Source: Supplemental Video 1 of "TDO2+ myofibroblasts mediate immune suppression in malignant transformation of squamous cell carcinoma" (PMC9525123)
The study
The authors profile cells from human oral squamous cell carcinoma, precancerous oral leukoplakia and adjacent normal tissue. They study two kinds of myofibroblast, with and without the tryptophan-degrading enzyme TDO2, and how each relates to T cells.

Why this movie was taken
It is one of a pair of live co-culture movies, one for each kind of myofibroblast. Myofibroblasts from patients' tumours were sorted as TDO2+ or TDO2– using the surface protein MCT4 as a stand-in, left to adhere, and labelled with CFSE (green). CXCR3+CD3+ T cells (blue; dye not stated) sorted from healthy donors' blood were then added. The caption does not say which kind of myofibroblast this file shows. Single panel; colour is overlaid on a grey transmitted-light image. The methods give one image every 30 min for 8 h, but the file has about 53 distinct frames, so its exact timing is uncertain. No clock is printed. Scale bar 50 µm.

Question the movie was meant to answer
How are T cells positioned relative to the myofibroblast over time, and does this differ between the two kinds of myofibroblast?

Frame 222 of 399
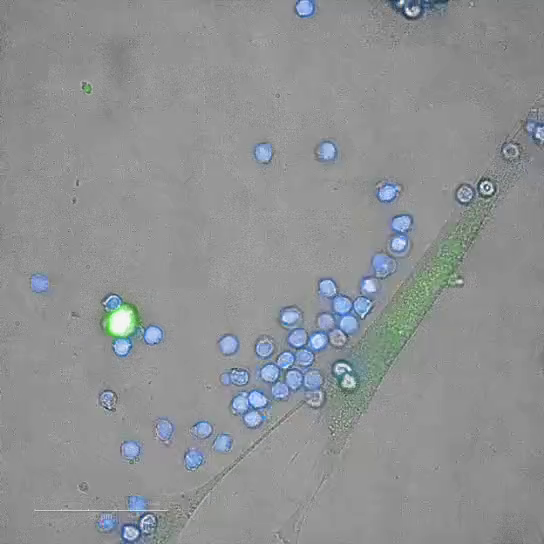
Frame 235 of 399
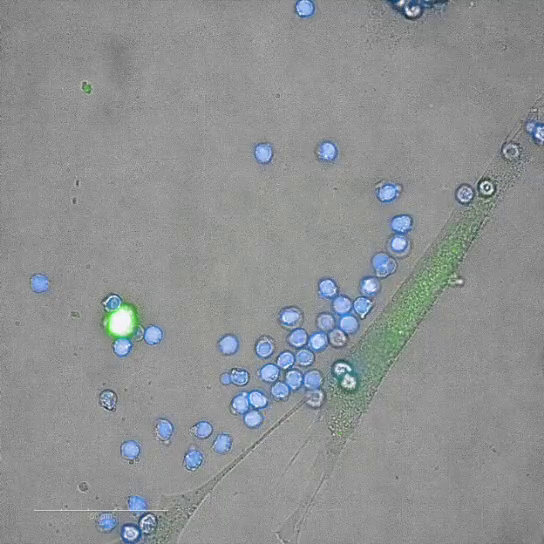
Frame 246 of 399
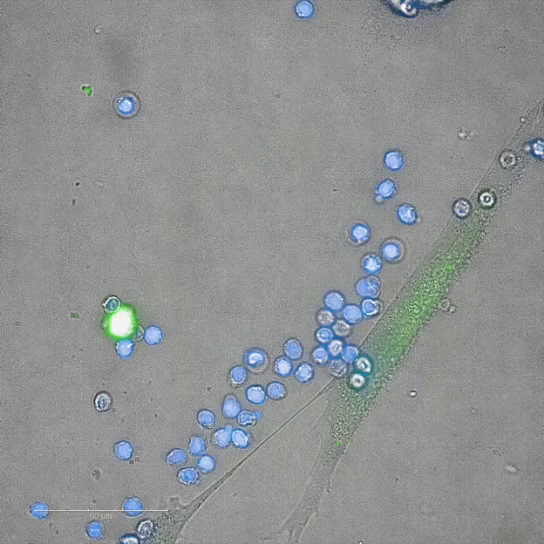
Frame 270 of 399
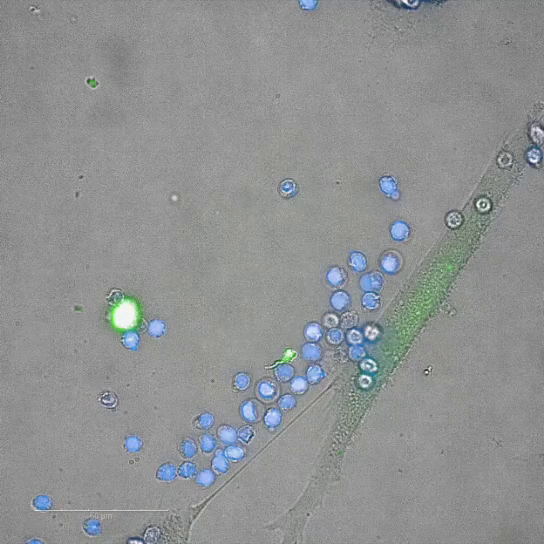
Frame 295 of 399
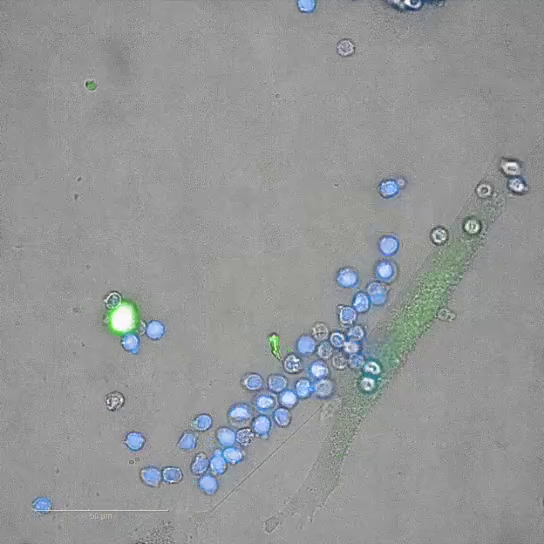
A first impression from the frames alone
T cells stack against one side of a thin tail strand and leave the wedge behind it empty. Seen in the frames: T cells are already on one flank at frame 1. From frame 222 to 295 they form a band that ends at the thin tail strand, yet almost none lie in the wedge between the strand and the second process, although it is only micrometres away. The edge stays sharp while the band slides along the strand, splits and rejoins (frames 295-368). The outer T cells do not touch the myofibroblast. Inference: a soluble chemokine spreading evenly from the cell should not leave one side and the wedge empty. The strand, its retraction fibres or an unseen matrix sheet may act as a low fence that stops T cells pushed or crawling from one side. An attractive coating on one side only is the other option. If this is a fence, counting T cells near the myofibroblast would partly measure barrier geometry and supply direction rather than attraction.

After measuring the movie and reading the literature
T cells pile on one side of myofibroblast
In one movie of one tumour-derived support cell, immune cells gathered on a single side and left a small gap beside a thin strand empty for about two hours, but images half an hour apart cannot show whether the strand stopped them.

The deciding tests (fast imaging of crossing, beads, CXCR3 block, matrix stain) cannot be run on this file. What follows separates what is seen from what is not.

Seen: T cells are one-sided and the wedge is empty. The file holds 17 images, one per 30 min, as in the Methods, and matches the TDO2+ row of Figure 5H. Left exceeds right in 17 of 17 images, with left area only 1.5-1.7 times larger. From 4 to 6 h the wedge has no detected T cell in 5 of 5 images, against 5 to 12 in its mirror. This is one myofibroblast and one wedge, re-imaged.

The fence is untested. No crossing attempt is resolved. The bias exists before the strand. At 4.5 h the nearest detected cell is 9 um off, although one undetected grey T cell overlies the strand tip. T cells also sit on the body and tail base, so cell material is not impassable. The strand joins a second cell, so it is not simply a tail. In favour, T cells that once lay in the later wedge patch are left of the edge after it shifts, as a moving fence could also give.

Movement gives mixed evidence. One hand-read T cell moved 11 to 26 um along the strand per step and 1 to 6 um across it, in 4 of 4 steps, including one step backwards. Image matching agrees in direction in 12 of 14 steps and disagrees in the last two; its step at 3.5-4.0 h is 4 um against 26 by hand. Per-cell matching shows no coherent slide. A loosely held raft shifted along an edge is my leading guess, at about 40%. Plate movement as its cause is inference only.

Uneven supply is not enough: far density is only 1.8 times higher on the left, from very few right-hand cells, and near even in video 2. Video 2, the TDO2- cell, is one-sided too, on its right in 14 of 17 images, so one-sidedness is not confined to the TDO2+ movie. Both favour the image-upper flank, but from one cell each.

The paper reads the pair as stronger attraction by TDO2+ cells and shows stills without counts. The nearest known work has endothelial focal adhesions as barriers to T cells. What remains is a caution: with one myofibroblast per condition and unexplained one-sidedness in both, closeness alone does not isolate chemoattraction. That does not refute it.

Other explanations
1. Physical fence (strand, lamella edge or unseen sheet), about 18%. FOR: empty wedge in 5 of 5 images; small across-edge steps in the one hand-read cell; band near the strand at 5.0-6.0 h. T cells that earlier lay in the later wedge patch ended up left of the shifted edge, which an edge that moves them would also give. AGAINST: the blue band is 9 um away at 4.5 h; T cells sit on the myofibroblast body, tail base and strand tip, so cell material is not absolutely impassable; the bias pre-dates the strand. Zero crossing attempts are resolved, so stopping itself is untested.
2. Soluble CXCL9/10/11 attraction, the authors' reading, about 17% as the main cause of position. FOR: higher chemokine mRNA in MCT4+ cells; detected T cells rise from 15 to 47 by 4.5 h in movie 1, not in video 2. AGAINST: even spread does not by itself give one side, and both movies are one-sided; one myofibroblast each.
3. One-sided adhesive coating or deposited chemokine, about 10%. FOR: stable groups. AGAINST: no stain; groups appear to slide.
4. Detection, area or repeated-frame artefact alone, about 2%: all three checked.
The rest is unassigned.

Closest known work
Nearest, PMC5810271 (opened): under endothelium, focal adhesions act as physical barriers and T cells crawl through the gaps. Same: structures of an adherent cell steer T cells. Differs: confined space, resolved crawling, no fibroblast. Left as new: only the setting, one wedge beside one strand, with stopping unproved.
PMC9525123 (source, opened): same movie, read as attraction; no flank, strand or wedge.
PMC8167051 (opened): neutrophils navigate round endothelial focal adhesions as obstacles.
PMC6679401 (opened): moving culture wells makes flow that settles cells unevenly; seeding of adherent cells, not T cells by a fibroblast.
PMC6094995 (opened): lymphocytes on gingival fibroblasts stay attached when plates are moved hard, which counts against passive T cells where they touch a fibroblast.
PMC4755752, PMC3878567: abstract openings only; stromal control of lymphocyte motility or migration.

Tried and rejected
Repeated frames as new evidence: rejected, only 17 images. Unequal area as cause of the bias: rejected. Uneven far supply as full cause: too weak, and nearly even in video 2. Green signal as proof that the wedge was earlier covered by myofibroblast: inconclusive, because haze gives fractions of 0.4-0.9 throughout. Dust pair as registration mark: rejected, it stays at 0,0 while the green speck jitters. Second specks template: failed, correlation 0.20 or less. Phase-correlation registration: unreliable with moving cells. Constant drift: not found.

